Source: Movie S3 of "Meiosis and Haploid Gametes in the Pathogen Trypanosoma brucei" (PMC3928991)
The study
The authors study sexual reproduction in T. brucei, the parasite of African sleeping sickness. Flies are infected separately with a clone expressing cytoplasmic red (RFP) or green (GFP) fluorescent protein. Trypanosomes from their dissected salivary glands are mixed in culture medium and filmed alive in a microslide capillary.

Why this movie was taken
To watch live cells of the two parental colours together after mixing. Glands were dissected 19 days after infection. The strain pair is not stated for this film (J10 RFP/1738 GFP or two F1 hybrid clones). It is a single field whose imaging mode changes: phase contrast, brief green then red fluorescence, a long Hoechst section (DNA of nucleus and kinetoplasts), phase contrast again, then red and green images. Red and green show each cell's parental origin; both colours in one cell would mean shared cytoplasm. In the last usable frame both colours are visible together. Frame interval and scale are not given.

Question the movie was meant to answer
How do the red and green cells behave towards each other, what DNA-containing bodies does each have, and does the colour of either cell change?

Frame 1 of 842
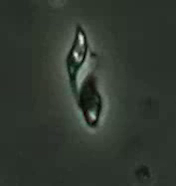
These are two trypanosomes from tsetse salivary glands, where *T. brucei* attaches to the epithelium, multiplies, and can also undergo meiosis. Each cell normally has one nucleus, a single flagellum that pulls it along, attached to the body for much of its length, and one mitochondrion whose DNA is packed into a kinetoplast at the flagellar base. Other work on salivary gland trypanosomes describes haploid, gamete-like cells: short, pear-shaped bodies with a long flagellum, carrying one nucleus and one or two kinetoplasts. Mixing parents that express cytoplasmic RFP or GFP tests whether such cells pair and fuse, because a protein from one parent should enter the other only if their cytoplasm becomes continuous. Hoechst will then show the nuclei and kinetoplasts of each.

At the start, the two cells lie in close association, probably touching: one has a broad body that narrows into a thin extension reaching the side of its stouter partner. The short, swollen bodies would suit gametes, but rounding from stress after dissection could look similar. Phase contrast cannot tell flagellar contact or overlap from membrane fusion, nor identify the bright patches inside the cells. The faint colour fringes probably reflect movement between colour exposures, so parentage remains unknown.

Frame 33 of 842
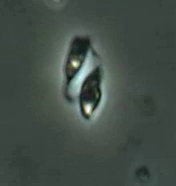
The two trypanosomes are still moving actively but stay together, which suggests that something tethers them, probably their flagella. The upper cell's tapered end bends into a hook that swings toward and away from its partner. A second thin process now spans the other side of the gap, apparently running from the lower cell's pointed end to the upper cell's flank. The cells thus probably lie antiparallel, each reaching along the other. A fine tip repeatedly flicks in and out of view beyond the lower cell, which suggests that the upper cell's flagellum passes over or under it and beats on the far side.

Dynein-driven flagellar bending probably powers these movements. The gap widens and then narrows as the cells shift from nearly end to end to more side by side, and the upper body's change from pointed to blunt fits rolling or tilting. In other mixtures, gamete-like trypanosomes pair by intertwining their long flagella, and compatible pairs can go on to exchange cytoplasm (PMC3936861), but chance entanglement is also possible. The bodies remain separate, and phase contrast shows no sign of fusion.

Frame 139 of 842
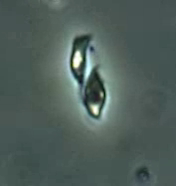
The two trypanosomes remain paired and draw closer along their flanks, but their bodies stay distinct. Early on they slide almost end to end as the upper cell looks longer and more slender. They then come back together, and by the end the upper cell's tapered end lies along its partner's side with only a narrow gap between the bodies. Staying together through this pulling strengthens the case for a tether over a chance encounter, though entangled or stuck flagella would behave the same way.

Each cell seems to supply a moving flagellum. A filament from the lower cell's pointed end at times stretches along the upper cell and projects past its far end, then curls into a small dark spot beside its flank. On the other side, a fine tip keeps appearing beyond the lower cell, in line with the upper cell's tapered end. Both move in and out of focus, which makes a fixed bridge between the cells less likely than my earlier note suggested. The upper cell's end switches between pointed, blunt and hooked, fitting continued twisting. Later movements are smaller, but both flagella may still be beating.

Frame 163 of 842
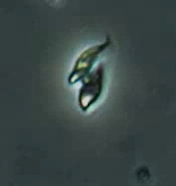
The upper trypanosome abruptly changes posture while staying with its partner, so whatever holds the pair together withstands vigorous movement. After a nearly still spell, its body bows outward, opening a wide gap spanned by a thin, blurred process still reaching the partner's flank. It then swings back with a rounded end beside the lower cell, while its far end tapers to a point. A strong flagellar bend, with the body rolling, could produce this.

The blurred process leaves the rounded end, so that end is probably the flagellar end, now tipped toward or away from the viewer. If so, the cells still lie antiparallel. At the far point, a second fine filament crosses the tip and extends past it. This is probably the lower cell's flagellum, seen earlier reaching along its partner, although the stretch between is not resolved. The lower cell has tilted too, as if pulled along or beating itself. The bodies now meet or overlap at a short junction near the rounded end and then hold nearly still. This could be an adhesion site, a crossing flagellum or simple overlap. Both outlines remain recognisable, and phase contrast cannot show whether cytoplasm is shared.

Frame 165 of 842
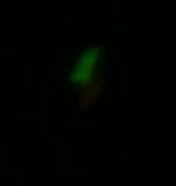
The two trypanosomes come from different parents and, as far as this image shows, still keep their cytoplasm separate. GFP fills the body of the upper cell and drops sharply where it meets its partner, so the upper cell belongs to the GFP parent. The lower cell gives only a very faint signal of a different hue, about a quarter as bright in the GFP channel. This is probably its RFP leaking into the detection, though autofluorescence is possible until the RFP image settles it.

A small soluble protein such as GFP would probably spread through a wide cytoplasmic opening within seconds. The steep boundary therefore argues that the junction seen in phase contrast is contact or overlap rather than open fusion. A very recent or narrow connection, or a trace of GFP too weak to detect, cannot be excluded. The fine tip beyond the upper cell's far end gives almost no GFP, as expected if it is the partner's flagellum crossing there, though a slender end of this cell with little cytoplasm would look similar.

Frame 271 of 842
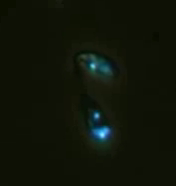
RFP fills the lower trypanosome and is not detectable in the clear part of its GFP partner's body, so the pair comes from opposite parents and shows no mixing of cytoplasm. RFP also reveals the lower cell's flagellum or flagellum-bearing tip, a thin process that leaves its tapered end and reaches past the GFP-parent cell's far tip. Images combining signals show brighter mixed patches in the RFP-parent cell, roughly where Hoechst then shows DNA, so these are probably DNA fluorescence leaking in.

The cells part, press together and part again, each apparently keeping its own DNA. Hoechst shows a compact spot in the lower cell, probably its kinetoplast, and a larger body, probably its nucleus, in the broad end. The GFP-parent cell has a similar spot beside a dimmer body, probably its nucleus, though residual GFP may blur it. When the bodies overlap, their spots briefly line up like the contents of one cell. The kinetoplast lies on the flagellar side of the nucleus in the lower cell, as in epimastigotes (PMC8113336); this would also suit a gamete.

One nucleus with one or two kinetoplasts would fit gametes (PMC8113336), but Hoechst brightness here cannot establish ploidy. The lower nucleus has bright points that could be uneven chromatin, division or an overlying second kinetoplast.

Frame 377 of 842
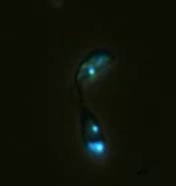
The two trypanosomes are joined by slender strands, which supports a flexible flagellar tether. They press together once more and separate. The GFP-parent cell then swings sharply, and two faint strands briefly enclose a small open loop in the gap. It settles with what looks like one strand running from its rounded end to its partner's tapered tip, a second lying close beside it and only faintly seen. The link holds through this turn and then keeps nearly the same shape. Because RFP showed a thin process leaving the lower cell's tapered end, one strand is probably that cell's flagellum and the other its partner's, though one looped flagellum or a thin body extension is possible. The strands show no Hoechst signal, as expected for flagella.

Each cell keeps its own DNA. In the lower cell, the kinetoplast lies between the nucleus and the tethered tip, so this is probably the flagellar end. Its nucleus keeps a bright point that moves with the cell, suggesting a fixed structure such as dense chromatin or an overlying second kinetoplast. The kinetoplast spots double only briefly, probably through movement between exposures.

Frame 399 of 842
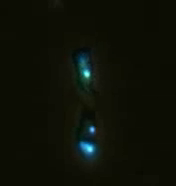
The two trypanosomes drift gently for most of this interval, then the GFP-parent cell swings abruptly into line with its partner. The lower cell tilts at almost the same time, suggesting that force passes through the link, though both flagella could be beating. A quiet spell followed by a fast swing suits intermittent flagellar bending better than passive drift. The gap narrows slightly, but the bodies do not meet. The strands, which again enclose a small faint loop just before the swing, are now barely traceable, probably blurred or out of focus rather than lost.

In both cells the kinetoplast lies between the nucleus and the partner. Because the kinetoplast sits at the flagellar base, this mirror-image arrangement fits two cells linked through their flagellar ends, but does not prove it. Each cell keeps its own DNA. The lower nucleus looks more wedge-shaped, as rolling would produce, and its bright point turns with it, again favouring a fixed structure.

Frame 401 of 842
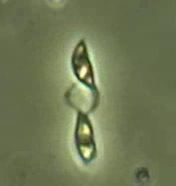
The two trypanosomes are held across the gap by what look like two flagella, one from each cell. As phase contrast returns, a thicker process leaves the GFP-parent cell's tapered end and curves to its partner's tip. A thinner one loops from that tip around the other side and fades near the GFP-parent cell's flank. The bodies keep much the same places as in the last Hoechst image, so these are probably the same two strands seen faintly there, now resolved.

The kinetoplast-bearing ends face each other, and each flagellum probably reaches toward the other cell, which fits the antiparallel arrangement. The thinner loop leaves the tapered end where RFP earlier marked the lower cell's thin process, so it is probably that cell's flagellum. One flagellum looping back could still look similar, and the thicker process could include a body extension. Where the strands meet, contact, crossing and adhesion look alike. The bodies themselves are clearly apart, so there is no broad fusion, though phase contrast cannot exclude a fine cytoplasmic link through the tips.

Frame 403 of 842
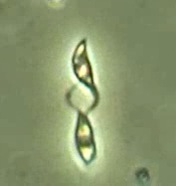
The two trypanosomes hold the same linked posture, and the sharper phase image strengthens the view that each contributes one of the strands. The GFP-parent cell's body narrows smoothly into the thicker process, which thins as it curves toward its partner. This is probably the tapering anterior end with its flagellum still attached, continuing as flagellum alone. The thinner loop runs from the lower cell's tip and still fades near the GFP-parent cell's flank, so its far end could lie free, touch that cell or pass out of focus.

The thicker process becomes faint just before the lower cell's tip, so attachment there is not shown, and neither is a cytoplasmic bridge. The GFP-parent cell looks slightly slimmer and its far bright patch is clearer, which a small roll or the focus change could explain. The strands barely move, so this brief interval shows no clear flagellar beating.

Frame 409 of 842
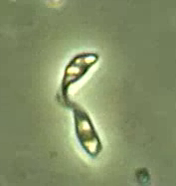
The GFP-parent cell snaps into a new posture, probably through a strong flagellar bend or a roll about the link, yet the pair stays connected. Its tapered end and thicker process sweep across the gap and reverse their curve, closing the open space between the two strands. The body leans over, and the lower cell tilts with it. The ghostly doubled body midway is one cell recorded in two positions, not division. The change falls between two recorded positions, so this was another brief burst after a quiet spell.

The thinner loop shifts along with the lower cell's tip rather than sweeping across with the GFP-parent cell, which supports its being the lower cell's flagellum. Its faint, broken end may be curling out of focus. The thicker process now runs visibly up to the lower cell's tip, strengthening the case for contact there, though intertwined flagella, adhesion, overlap and a fine cytoplasmic bridge would look alike. The main bodies remain separate.

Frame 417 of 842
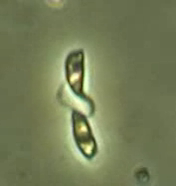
The GFP-parent cell swings back, probably by rolling and bending about the link, and reopens the space between the two strands. Its body comes upright while its far end turns blunt and loses its bright patch, as rolling would produce. Its tapered end crosses the gap and curves into a hook beside the shoulder of the lower cell. The lower cell tilts only slightly, so the link seems to allow much of this turn without dragging the partner.

The thinner loop keeps its place on the opposite side, still rising from the lower cell's tip and fading near the GFP-parent cell's flank. Each cell thus seems to send a flagellum toward the other's side, which strengthens the antiparallel, two-flagellum picture.

A clear gap now separates the thicker process from the lower cell's very tip, so the contact I favoured there was probably overlap or a sliding contact. The process may touch the lower cell's shoulder instead or pass over it. The bodies remain separate.

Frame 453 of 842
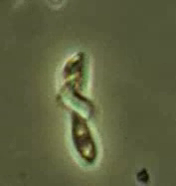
The two trypanosomes stay linked and make only small adjustments, so their paired flagella, if that is what the strands are, hold a fairly stable twisted arrangement between bursts of movement. The bodies ease slightly apart and then closer again, while the GFP-parent cell leans and its far end becomes more pointed, as a small roll or flagellar bend would produce.

As the cells close up, the thinner loop is traceable from the lower cell's tip right to the GFP-parent cell's flank. After a change of focus, a narrow bright line crosses that cell's body where the loop meets it. The lower cell's flagellum may therefore continue over or under its partner, making a free end beside the flank less likely. The line lies close to the cell's earlier bright patch, though, so it could be that patch seen at another focus. Wrapping would explain how the link survives strong swings without fusion. The thicker process still hooks beside the lower cell's shoulder, with no resolved attachment, and the main bodies remain separate.

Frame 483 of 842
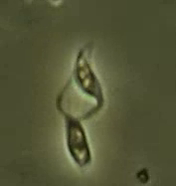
The two trypanosomes go through another burst of bending and then settle with their link opened into a nearly complete ring, as crossed or intertwined flagella would allow. The GFP-parent cell's far end swings outward and its body arches while the lower cell tilts, then both straighten. A quieter spell follows, in which the strands fade mainly with focus, before the space between them widens.

The thicker process now thins as it curves to the lower cell's tip, where the thinner loop also starts. This weakens my suggestion of contact at the shoulder and favours a sliding or crossing contact, though adhesion or a fine bridge at the tip remains possible. The thinner loop again reaches the GFP-parent cell's flank, and a faint filament appears beside and beyond that cell's far end. It could be the lower cell's flagellum emerging after crossing its partner, supporting wrapping, but its path across the body is not resolved. The main bodies remain separate.

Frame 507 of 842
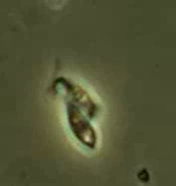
The GFP-parent cell jackknifes about the flagellar link and folds down beside its partner, so the link behaves as a flexible hinge. Its far end first swings quickly outward while its tapered end crosses toward the thinner loop, shrinking the ring to a small eyelet. After a brief hold, the body blurs, probably tilting out of focus, and then drops over its partner's flank. Both tapered, kinetoplast-bearing ends now point roughly the same way, so my antiparallel picture describes one posture, not a fixed arrangement.

In the eyelet, the strands meet near both cells' tapered ends, as intertwined flagella would. The loop's contact with the GFP-parent cell's flank was thus probably a crossing rather than a fixed attachment. A fine filament now projects beyond the folded end, probably a flagellar tip, though its owner is unclear.

The lower cell tilts and finally shifts toward the hinge, perhaps pulled by its partner. The bodies overlap, but both outlines remain traceable, with no evidence of fusion.

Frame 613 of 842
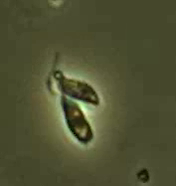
The two trypanosomes settle side by side and stay linked at their tapered ends through a long quiet spell, so a folded, roughly parallel posture can be as stable as the earlier antiparallel one. The GFP-parent cell comes back into focus along its partner's flank, with a thin bright line between the bodies. It then pivots outward late in the interval, opening a V whose apex is at the tapered ends. The lower cell's tip still meets the GFP-parent cell there, which fits a hinge near the flagellar ends rather than adhesion along the bodies.

At the hinge, the GFP-parent cell's hooked end tightens into a small ring, probably a curled flagellum or tapered tip seen nearly end-on. The projecting filament holds its position and now seems to run into the outer loop toward the lower cell's tip. It is therefore probably the lower cell's flagellum passing the ring, though the crossing is unresolved. The GFP-parent cell's bright patch fades, as rolling or refocusing would cause. Both bodies keep separate outlines, without visible fusion.

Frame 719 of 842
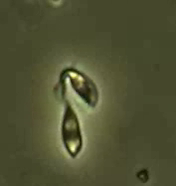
The two trypanosomes stay linked through another round of swinging and folding, and their connection still looks like two strands lying side by side. The small ring at the hinge opens into a broad hook, supporting my view that it was the GFP-parent cell's curled end seen nearly end-on. That cell lifts away from its partner, and two thin strands then span the gap. It swings back over its partner's flank, lies alongside it and then pivots outward again, so the folded posture is only one stop in a repeated movement, probably driven by flagellar bending.

The hook finally straightens into an arch running down to the lower cell's tip, with a fainter strand bowing beside it. The arch is probably the GFP-parent cell's tapered end and flagellum, and the bowed strand its partner's flagellum, though a fine cytoplasmic bridge within the arch would look similar. The projecting filament disappears and returns, probably as a flagellar tip moves through focus. The lower cell turns upright and looks slimmer, its far end more pointed, as rolling would cause. The main bodies remain separate; fluorescence must test whether any cytoplasm passes between them.

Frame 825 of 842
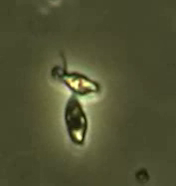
The linked trypanosomes pull their strands apart into an open loop and then draw together as the link coils up, as flexible, intertwined flagella would allow. At first the GFP-parent cell swings crosswise, and a thicker strand from its tapered end and a thinner one enclose a clear eye above the lower cell's tip. The strands then close up again. The lower cell is pulled or swims toward the hinge, the link curls back into a ring, and the GFP-parent cell folds beside its partner. After a hold, that cell lifts away, turning short and very bright, probably by tilting out of focus, and then pivots crosswise as the ring tightens into a dark knot.

The lower cell's tip now meets the GFP-parent cell's flank rather than the knot, though a link could be hidden behind the body. A filament stays extended beyond the GFP-parent cell's tapered end; it may be the lower cell's flagellum emerging after crossing its partner, or the GFP-parent cell's own. Both bodies remain distinct, but this contact cannot exclude a small cytoplasmic opening.

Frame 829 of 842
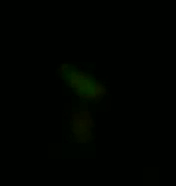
The two trypanosomes still show no detectable mixing of cytoplasm after their long, linked struggle. They hold their posture in phase contrast, and the fluorescence image then shows GFP filling only the same cell as at the start. The lower cell gives just a very faint signal of a different hue, again probably RFP leaking into the detection or autofluorescence. GFP falls away sharply at the side facing the lower cell's tip, so their meeting was probably contact or overlap, not open fusion. The dark zone between the signals need not be a real gap, because that narrow tip is too dim to show here.

The image is too dim to exclude a narrow or very recent connection. GFP in its own cell is about 40% fainter than in the first GFP image, but bleaching, focus or exposure could explain this, and the partner's weak signal is unchanged rather than increased. The coiled knot and projecting filament give no distinct signal, as slender flagella would. The dull fringe at the GFP-parent cell's far end is too weak to count as RFP; the RFP image must test transfer in that direction.

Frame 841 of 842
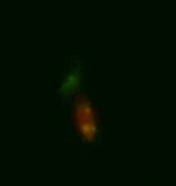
The two trypanosomes end as they began, linked, from opposite parents and without detectable exchange of cytoplasm. RFP fills the lower cell strongly, as in the first RFP image, and the GFP-parent cell's body still shows no clear RFP. A further GFP image shows GFP bright in its own cell. The partner's weak signal reaches about a third of that brightness, against about a quarter at the start, but the background has risen too, so this is poor evidence for transfer and cannot exclude a trace.

The GFP-parent cell swings from crosswise to upright, then tilts and appears shorter as it turns or leaves focus. The bodies remain close, with only a dim boundary between them.

Mixed signal then appears in the RFP-parent cell, strongest in a compact spot nearer its partner and a larger patch with a bright side point. These resemble the kinetoplast and nucleus seen with Hoechst. Similar patches were present in the first mixed images, so they are not a colour acquired during the interaction. DNA fluorescence is probably leaking in, with some blending of successive images. Transferred GFP should spread through the cytoplasm. This long flagellar interaction thus ends without evidence of fusion, although a narrow or very recent connection remains possible.

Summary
Salivary-gland trypanosomes swim by flagellar beating, and in other mixtures gamete-like forms intertwine long flagella, compatible pairs sometimes exchanging cytoplasm (PMC3936861). Here, a GFP and an RFP cell stayed associated throughout, probably linked by their flagella, while their bodies repeatedly met and parted. Frame interval is unknown, so times are frame numbers.

From 1 to 163 the pair twisted together, each seeming to send a moving flagellum along the other. GFP (165) filled one cell and RFP (171–173) the other, including a thin process reaching past its partner's far tip. In the Hoechst section (to about 399), each cell kept one nucleus-like body and at least one kinetoplast-like spot, even after overlapping, and two faint strands spanned the gap (321, 331). Phase contrast from 401 resolved these, probably one flagellum per cell. Between quiet spells the GFP-parent cell swung, reversed its curve (409), and folded beside its partner (507). That folded posture persisted to 613, so the link acts as a flexible hinge. The strands opened again into a loop (721–727) and later coiled into a knot (825). GFP (829) and RFP (831) still marked separate bodies.

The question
Largely answered for this pair. The GFP and RFP cells interact persistently, probably through crossed or intertwined flagella (1–163, 321–331, 401–507, 613–825), though adhesion or a fine bridge is not excluded.

Hoechst shows one nucleus-like body and one clear kinetoplast-like spot in each (271–399), with the kinetoplasts on the flagellar side of the nuclei. A second kinetoplast beside the RFP-parent nucleus remains possible, and ploidy cannot be read.

Neither cell clearly changes colour: GFP stays in one body (165, 829, 835) and RFP in the other (171–173, 831). The mixed signal in the RFP-parent cell at 841 is concentrated at DNA-like spots and resembles that at 169–179, so it is probably leakage or image blending, not transferred GFP. Broad fusion is unlikely, but traces of transfer, or narrow or very recent continuity, cannot be excluded.

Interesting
1. The link survives folding and coiling, while its contact points appear to shift. Intertwined flagella could hold partners before membranes commit to fusion. I am fairly confident of a flexible link of two strands, but not of how they hold together. Labelled flagellar membranes filmed at high speed, followed by electron microscopy of the same pairs, would separate wrapping, adhesion and bridging.

2. The RFP-parent nucleus carries a bright point that turns with the cell. It could be a second kinetoplast, as in about half of described gametes (PMC8113336), or dense chromatin. Confidence is low. Three-dimensional imaging with a kinetoplast marker would decide, and calibrated DNA measurements would test ploidy.

3. Close, repeated body contact brings no detectable cytoplasmic exchange. Contact may be insufficient for fusion, perhaps because the cells are immature, incompatible, stressed or simply entangled. In other work, same-strain gametes also pair by their flagella yet rarely show mixed fluorescence (PMC3936861), so pairing and fusion are probably separate steps. I am confident there was no broad mixing, but not of the cause. Following identified pairs with a gamete-stage marker and longer two-colour imaging would test this.

